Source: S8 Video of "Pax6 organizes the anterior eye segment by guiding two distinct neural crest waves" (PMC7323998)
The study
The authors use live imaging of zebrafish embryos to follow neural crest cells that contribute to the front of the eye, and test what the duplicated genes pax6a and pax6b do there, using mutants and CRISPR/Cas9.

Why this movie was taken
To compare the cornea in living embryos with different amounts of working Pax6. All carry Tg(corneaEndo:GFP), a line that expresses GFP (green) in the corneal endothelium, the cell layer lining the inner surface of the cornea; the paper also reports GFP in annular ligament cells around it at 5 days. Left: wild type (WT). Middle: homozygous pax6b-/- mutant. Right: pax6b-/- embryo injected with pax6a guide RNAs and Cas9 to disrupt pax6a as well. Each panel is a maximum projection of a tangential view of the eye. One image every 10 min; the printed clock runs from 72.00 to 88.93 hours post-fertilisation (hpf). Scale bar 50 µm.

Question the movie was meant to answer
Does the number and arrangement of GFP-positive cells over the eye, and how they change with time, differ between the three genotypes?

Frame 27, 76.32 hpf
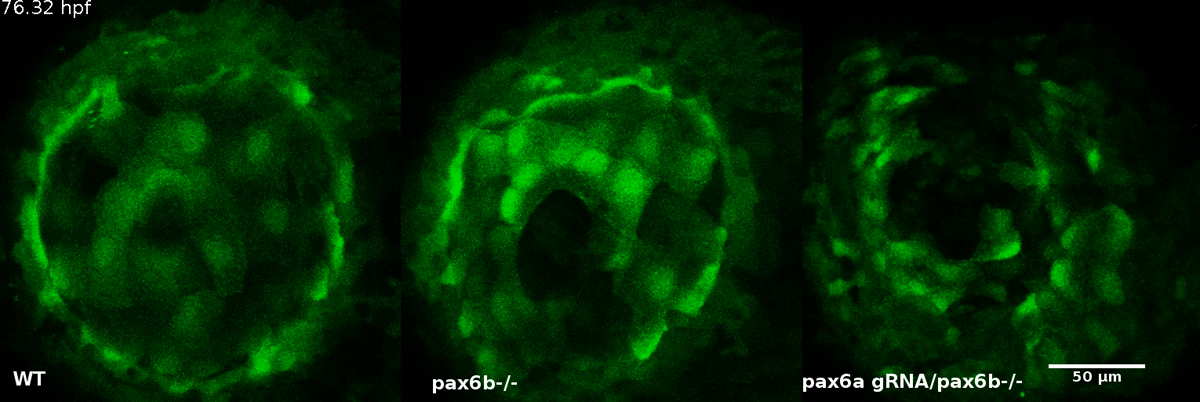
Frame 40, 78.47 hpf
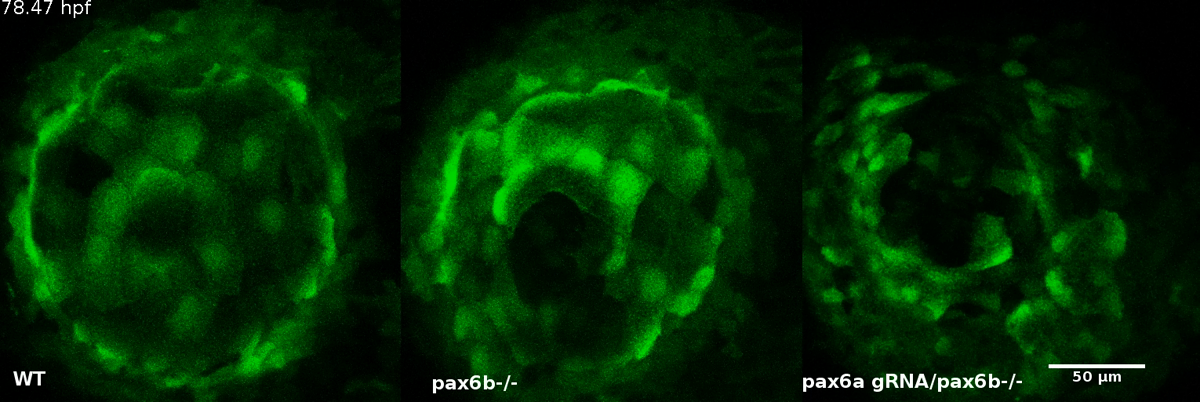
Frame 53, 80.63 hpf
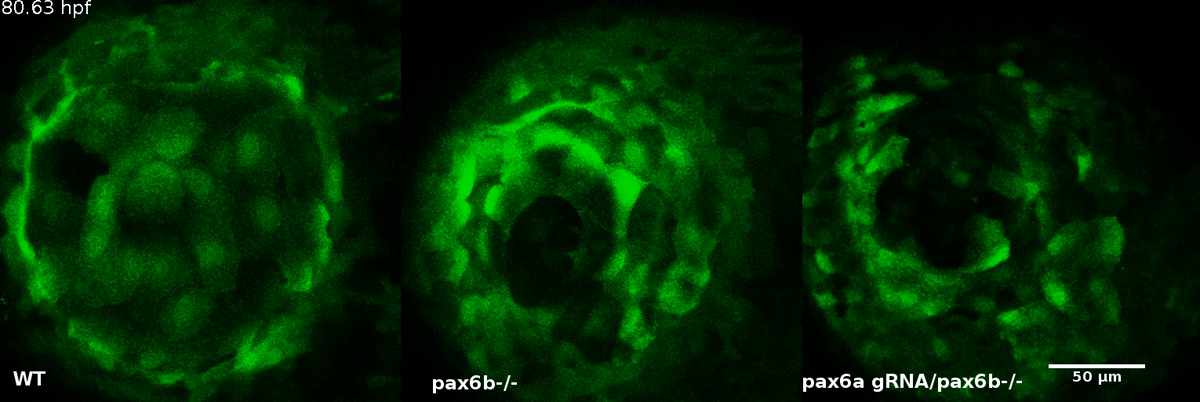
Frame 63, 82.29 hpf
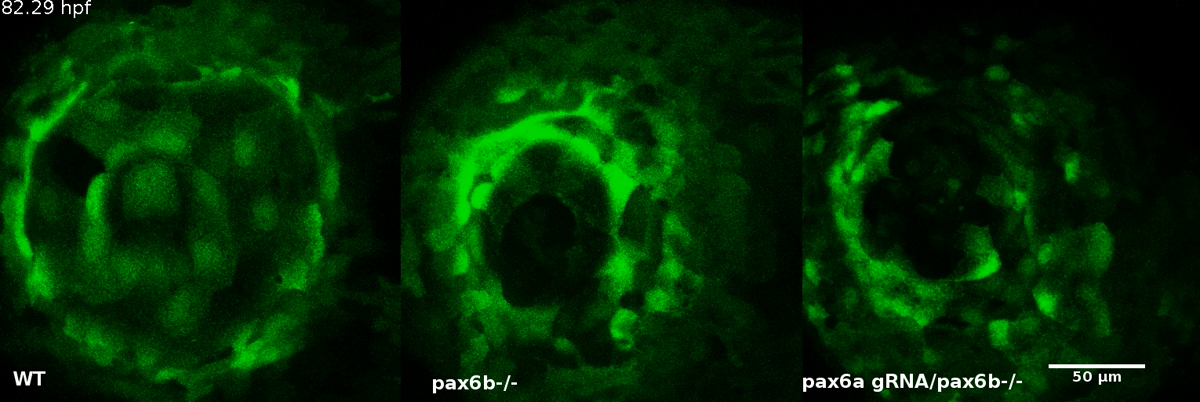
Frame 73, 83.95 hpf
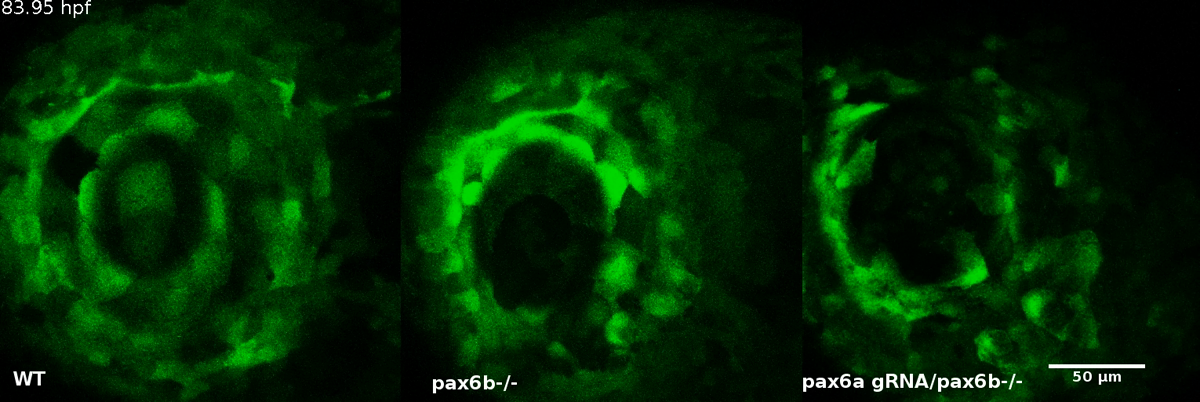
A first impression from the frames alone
The opening has two independent edges: a sharp inner core that keeps its size while the bright cell bodies recede from it. Seen: the dark core stays about 40 by 55 µm to about 82.3 hpf and is still traceable to about 86-88 hpf. Meanwhile the bright border moves outward, enclosing about 70 by 85 µm, and a dim granular fringe fills the difference. One retracting free edge should carry both boundaries together. Inference: the inner edge may be fixed to something under or over the layer. It could be thin cell lamellae anchored there, or a disc of persistent lens-cornea contact that excludes endothelial cells. Established: PAX6 loss in mammals can cause Peters-type anomalies with lens-cornea adhesion and missing central endothelium. A fixed adhesion would explain a hole of constant size better than slow migration alone. A depth or tilt effect on the outer border remains a strong alternative.

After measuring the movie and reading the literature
Upper hole edge stays; bright cells shift outward
In one pax6b-mutant fish eye the upper edge of a hole in the inner corneal layer holds nearly still for six hours while the bright cells above it shift or thin outward, but this is not seen all round the hole, and a similar outward-moving collar in a normal eye argues against needing a glued-down core.

What cannot be tested comes first: there are no z-stacks, lens label or membrane marker, and only one pax6b-/- eye carries this reporter among the movies. Any cause is therefore inference.

What is seen: the corneal endothelium of this mutant has a hole over the lens. Along its upper side the inner edge stays within 25-28 µm of the hole centre from frame 27 to 63, while the bright collar edge moves from 40 to 52 µm. Shifting the hand-placed centres by up to 6 pixels gives inner +1.0 +/- 2.9 and outer +12.4 +/- 3.0 µm, with the outer moving more in 25 of 25 trials. The inner edge is 1.0-1.6 µm wide until frame 94, so the fringe ends at a real margin.

What is not seen: a hole that keeps its size. The full pattern appears in 1 of 6 sectors. At upper left both edges move out, at upper right hardly either, at left-low and lower right the outer edge moves inward, and at the bottom no fringe is resolved. Area grows from about 1440 to 2070 µm² by frame 63. The reader's observation is partly confirmed.

Is the core glued to the lens? I cannot tell. In the WT eye, which has no hole, a bright collar also spreads, peak 21 to 34 µm, round a dark annulus, so a moving collar does not need a pinned hole. Flow that is outward at the centre and inward at the periphery occurs in 3 of 24 windows in WT, 2 of 24 in the mutant and 0 of 24 in the lensless eye. I read this, at about 45%, as the chamber getting shallower and the lens thinning the layer over it, with the hole's upper margin simply stalled. Against me, the mutant pattern later expands at all radii (frames 79-90), and the up/down asymmetry suits tilt or a height change, which I now put at 25%.

The nearest paper opened, on the same mutant, already shows the cornea apparently against the lens and a disrupted endothelium at 7 dpf (PMC4334901). The source paper lists lens-cornea attachment and deflated chambers and shows WT rings in Figs 5B and 10O, which it suggests may reflect division and migration. Left as new is only the live edge behaviour in one mutant eye and the parallel collar in one WT eye. XZ reslices of the original stacks would decide.

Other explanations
1. Tilt, height or curvature change, or clipped z-range, altering the projection: about 25% (raised). For: outer edge moves out above and in at lower-right, as a tilt or sideways shift would give; late whole-pattern expansion; drift; no depth data. Against: the inner edge above stays put and sharp; the opposite-sign windows.
2. Thin lamellae left by retracting cells, anchored at their tips: about 15%. For: sharp thin fringe. Against: WT collar moves without a hole edge; no membrane marker.
3. Disc of lens-cornea adhesion pinning the core (first reader): about 12%. For: incomplete lens-cornea separation is known in this mutant at 5-7 dpf. Against: fixity holds in few sectors, hole area grows, and nothing places contact at the core. Not excluded.
4. Haze or display saturation: under 3%; edge width 1.0-1.6 µm on ungained data.

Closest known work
PMC4334901 (opened), nearest: same mutant. Almost no anterior chamber and malformed cornea apparently in contact with the lens at 7 dpf, disrupted endothelium with protrusive cells, likened to Peters anomaly. Same: contact and defective endothelium. Left as new: only the live behaviour of the upper hole edge and collar at 76-88 hpf in one eye, and the parallel collar in one WT eye.
PMC7323998 (source, opened): see above.
PMC7350768 (not opened; search listing): human type II Peters anomaly with keratolenticular adhesion; analogy only.

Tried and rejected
Automatic core-following failed (it followed a dim ventral cell). My first version generalised from the upper sector; the six-sector test forced the claim down. Centre jitter leaves the upper result standing. Haze rejected by edge width. The lensless jump at frames 70-74 is about 8 µm translation without radial flow. That eye shows no clear core-plus-fringe by eye. Automatic ring finding in S10 jumped between structures and is unusable. SB-505124 eyes too weak and coarse to measure two edges. Searches for lens pressure on developing endothelium found no match.

